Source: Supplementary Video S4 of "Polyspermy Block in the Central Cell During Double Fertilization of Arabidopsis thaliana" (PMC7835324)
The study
A pollen tube delivers two sperm cells to an ovule, between two female gametes, the egg cell and the central cell. The authors damage single cells inside the ovule with a femtosecond pulse laser, or use mutant pollen carrying extra sperm cells, and film fertilization live to ask how sperm cells are shared between the female gametes.

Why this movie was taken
It shows an ovule whose egg cell nucleus was laser-irradiated about 2–3 h before imaging. Ovules and a pollinated, cut stigma lie together on pollen medium (semi-in vivo assay). Green is H2B-GFP, marking nuclei of the female gametophyte; magenta is HTR10-mRFP, marking sperm nuclei. Autofluorescence can outline the embryo sac. Each frame is a maximum-intensity projection of seven spinning-disc confocal planes 3 µm apart, every 5 min, with the clock printed from -25 to 35 min; 0 min is the last frame before pollen tube discharge. White and yellow arrowheads mark individual sperm nuclei. Single panel; scale bar 20 µm.

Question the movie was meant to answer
When a pollen tube discharges into an ovule with an irradiated egg cell, where does each sperm nucleus go, if anywhere, and when?

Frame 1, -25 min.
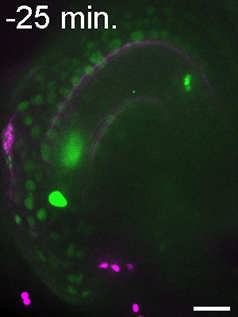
In an Arabidopsis ovule, the curved embryo sac holds the egg cell and two synergids at its micropylar end, and a large central cell stretching toward the chalaza. Normally a pollen tube enters through the micropyle and bursts into a receptive synergid, releasing two sperm cells between the gametes. One fertilizes the egg to start the embryo; the other fertilizes the central cell to start endosperm. With the egg nucleus irradiated, the experiment asks whether a sperm still enters the egg, whether the central cell takes one or both, or whether one is left stranded.

The system is still before discharge. No HTR10-mRFP nucleus lies inside the embryo sac; several sit outside or near the micropylar end, including a close pair, the expected cargo of one tube. Several sperm nuclei suggest more than one tube is nearby, and which will be delivered is not yet clear. The intense, compact H2B-GFP body nearest the micropyle is probably the two synergid nuclei overlapping in projection: in other ovules of this study the brightest nuclei at this end are a close pair, and sperm bound for the egg stop chalazal to them. A condensed, damaged egg nucleus is a less likely alternative. The larger, diffuse nucleus beyond it is probably the central cell's. These identities are inferred from position. The small chalazal cluster is probably antipodal nuclei; weaker H2B-GFP marks surrounding ovule tissue, and autofluorescence outlines the sac.

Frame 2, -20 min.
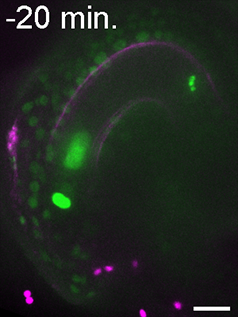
The ovule is still waiting for discharge while pollen tubes carry sperm toward it. Sperm cells have no motility of their own; they travel behind the tube tip as part of the male germ unit, probably driven by actomyosin in the tube cytoplasm. After allowing for a small drift of the whole ovule, two HTR10-mRFP nuclei near the micropylar end have advanced together by roughly 6 µm, leaving the dimmer third nucleus behind. That suggests one tube's sperm pair, with the third belonging to another tube, though 5 min gaps leave identities uncertain. Another sperm nucleus has appeared farther away, while the tight pair outside the ovule moved little beyond the drift.

No sperm nucleus has entered the embryo sac. The compact, intense H2B-GFP body now looks slightly notched, as two overlapping synergid nuclei would. A faint diffuse signal now shows between it and the presumed central cell nucleus, where the egg nucleus should lie, so it could be the damaged egg nucleus, although a deeper nucleus cannot be excluded.

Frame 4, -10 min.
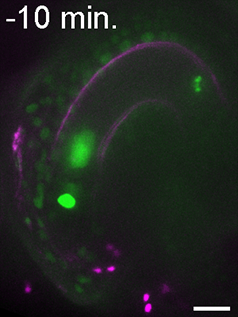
Several pollen tubes now appear to be carrying sperm around the same micropyle, so the cargo to be delivered is still undecided. Allowing for ovule drift, the bright sperm pair near the micropylar end inched on by about 3 µm to -15 min and then stalled, its two nuclei slightly farther apart. Meanwhile a dim HTR10-mRFP pair has appeared ahead of it, closer to the embryo sac. The earlier lone dim nucleus may belong to this pair. That would need about 3 µm/min, feasible for transport in a growing tube, but the 5 min gap leaves it unproven; its dimness probably reflects depth. Another pair is moving toward the ovule from farther out, while only one nucleus now shows where the outlying tight pair sat.

No sperm nucleus has entered the sac. The intense H2B-GFP body first rounds up, losing its notch, then becomes an oval pointed at one end. Two synergid nuclei turning over each other could explain this, but the signal is too bright to resolve them. The faint nucleus-like signal beside it persists and becomes clearer.

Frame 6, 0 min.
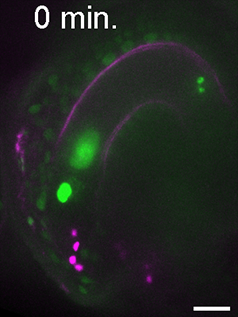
Sperm are now being carried up the micropyle toward the egg apparatus, but the tube has not yet burst. Four HTR10-mRFP nuclei form a file along the micropylar path, the leader about 17 µm short of the edge of the intense H2B-GFP body. A dim nucleus appeared ahead of the bright pair at -5 min. By 0 min the file had turned toward the sac: the three nuclei already visible had advanced about 10–14 µm in 5 min, and a fourth, probably the leader's partner, had come into view. The ordered file fits sperm still confined in tubes. Two pairs probably mean two tubes on one route, although one tube carrying extra sperm is not excluded, and which nuclei will be discharged remains open.

The bright pair had therefore only paused, while the dim pair I placed ahead of it stayed put and faded, so it is probably not the leading cargo. The outlying pair also advanced, by about 10 µm, while dimming.

The intense H2B-GFP body moved about 5 µm chalazally and lengthened along the sac, and the faint signal now lies at its side. If the body is the synergid nuclei, this suggests cytoplasmic rearrangement or pressure from the arriving tube; the cause is not shown.

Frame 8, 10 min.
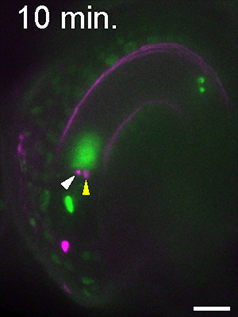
A pollen tube has now discharged, and two sperm have been thrown through the egg apparatus to the egg–central cell side. By 5 min, two HTR10-mRFP nuclei lie side by side just micropylar to the central cell nucleus, probably the leading two from the file. That is at least 35 µm in one interval, fitting bulk cytoplasmic ejection rather than tube growth. The central cell nucleus is briefly squashed at 5 min, from about 25 to 20 µm long with a flattened micropylar edge, and regains most of its length by 10 min, as expected if discharge pressed on it. The two sperm stay beside it through 10 min, resembling the pause before gamete fusion, which in normal ovules comes within 7.4 ± 3.3 min of discharge (PMC9909283). Both remain compact, so neither fusion nor target choice is established.

The intense H2B-GFP body loses about half its projected area, becoming a rod about 9 by 4 µm, and shifts about 4 µm micropylarly, while the faint signal beside it largely disperses. This fits receptive synergid breakdown: one of two overlapping nuclei may have been lost, or a nucleus crushed.

Two brighter sperm nuclei move up about 15 µm to where the leaders had been, supporting a second, unburst tube, then slip back about 7 µm by 10 min and merge into one teardrop-shaped signal, possibly both overlapping.

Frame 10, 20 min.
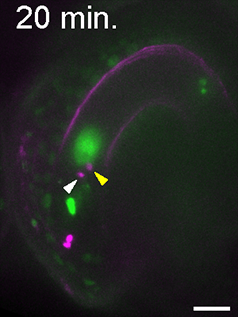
The two delivered sperm are now parting, and one is probably entering the central cell. After allowing for drift, the yellow-marked HTR10-mRFP nucleus advances about 5 µm chalazally in two steps. The central cell nucleus shifts by almost the same amount, so the pair travel together and the gap between them does not yet close. The white-marked nucleus stays compact and nearly in place. This selective movement argues against bulk flow and suggests that the yellow-marked sperm has fused with the central cell and is moving with its cytoplasm. In Arabidopsis, central cell actin carries the sperm nucleus inward after fusion (PMC8652256). Its more diffuse signal may reflect early chromatin loosening, though depth could contribute. Karyogamy is not established.

The white-marked sperm may still be outside the gametes or may have entered the egg without migrating; these frames cannot separate those options.

The micropylar teardrop did hide two sperm nuclei: they separate and surge about 12 µm toward the sac at 15 min, then retreat about 9 µm by 20 min. Such reversible transport fits an intact second tube. A small, faint H2B-GFP speck now shows chalazal to the bright rod.

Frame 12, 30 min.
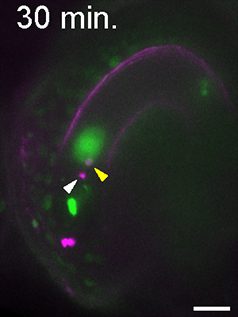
The central cell has now probably drawn one sperm nucleus up to its own nucleus, while the other delivered sperm shows no sign of progress. Allowing for drift, the yellow-marked HTR10-mRFP nucleus advances about 3 µm chalazally, mostly early, until it overlaps the micropylar rim of the central cell nucleus. Its signal stays paler and broader and mixes with H2B-GFP. That fits sperm chromatin loosening at the start of karyogamy, probably after actin-driven transport, but a projection cannot separate fusion from overlap in depth.

The white-marked nucleus stays compact, bright and essentially in place 25–30 min after discharge. In normal ovules, sperm pause only several minutes before fusing and moving, so this one is probably still unfused. Entry into an egg that cannot pull it inward or decondense it remains possible.

The micropylar pair reorients from lengthwise to crosswise without net advance, consistent with sperm held in an undischarged second tube.

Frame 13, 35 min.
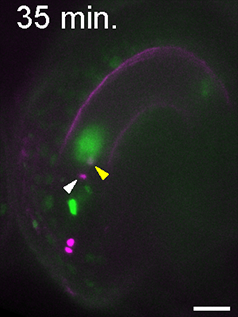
The central cell is probably continuing to merge one sperm nucleus with its own, while the second delivered sperm remains stranded. Allowing for drift, the yellow-marked HTR10-mRFP nucleus moves less than 1 µm, staying on the micropylar rim of the central cell nucleus, and becomes fainter. Other nuclei in the sac dim in this frame too, so a focus change probably explains part of that last step; but since 10 min its signal has fallen by almost half while its partner's has not, as expected if only its chromatin is dispersing. Completed karyogamy is not shown.

The white-marked nucleus stays in place and compact, only slightly flatter and dimmer. It remains about 8 µm from the faint, irregular H2B-GFP remnant that may be the damaged egg nucleus, with no approach to it. In a non-irradiated ovule filmed the same way, both sperm nuclei part and fade to about half or less by this time. Thus 35 min after the last pre-discharge frame, one sperm has probably fertilized the central cell, and the other has joined neither female nucleus. The central cell has not visibly drawn in the spare sperm, but plasma membrane fusion with the egg or later fertilization cannot be excluded.

The micropylar sperm pair swings back lengthwise and separates without entering the sac, still consistent with an unburst second tube.

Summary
A pollen tube carries two immotile sperm to the embryo sac and bursts, probably into a synergid; normally one sperm fertilizes the egg and the other the central cell. From -25 to -5 min, several sperm nuclei moved outside or near the micropylar end, with stalls and restarts. By 0 min, four formed a file heading toward the egg apparatus, probably from two tubes. Discharge occurred between 0 and 5 min and placed two sperm beside the central cell nucleus, which was briefly squashed, while an intense H2B-GFP body, probably the overlapping synergid nuclei, lost half its projected area. The two sperm stayed beside that nucleus through 10 min. By 20 min they had parted: the yellow-marked nucleus moved chalazally together with the central cell nucleus, probably inside the central cell, and by 30 min it overlapped the rim of that nucleus, growing paler and broader. The white-marked nucleus stayed compact and nearly in place to 35 min. Two other sperm remained in the micropyle, probably in an unburst second tube.

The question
The movie answers partly. The destination of one sperm is fairly clear: the yellow-marked nucleus leaves its partner between 10 and 20 min and reaches the central cell nucleus by 30–35 min, so the central cell probably took only one sperm. The white-marked nucleus goes nowhere. From 10 to 35 min it stays within about 1.5 µm after drift correction, keeps its brightness and joins no visible female nucleus, which suggests it was left unfertilizing; in a non-irradiated ovule filmed the same way, both sperm nuclei part and fade over this time. The frames at 10, 20 and 35 min show this best. Without membrane markers, they cannot exclude fusion with an egg unable to move the nucleus, or a later event. Completed karyogamy is also unproven, and the egg nucleus is not securely identified.

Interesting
The central cell nucleus shifted about 6–7 µm chalazally between 10 and 35 min, after drift correction, mostly by 20 min, and the yellow-marked sperm nucleus moved with it. Actin reorganization after fusion could move both nuclei; recovery from discharge-related pressure is an alternative. The movement is fairly certain, the cause is not. Test it with a central cell actin reporter and dominant-negative actin.

A second sperm pair entered the micropyle before discharge, moved up at 5 min, slipped back, surged inward at 15 min, retreated and remained undelivered. Failed fertilization by the first tube therefore did not call in this second tube, though it could prolong its stay; the egg damage itself, made hours earlier, could still have played a part. The second tube is likely but unseen. Label tube membranes and compare intact with irradiated ovules.

The intense H2B-GFP body lost about half its projected area at discharge, then persisted as a compact rod to 35 min. Loss or crushing of a receptive synergid nucleus is likely, but an egg nucleus compacted by damage is possible. Test it with separate egg and synergid markers.

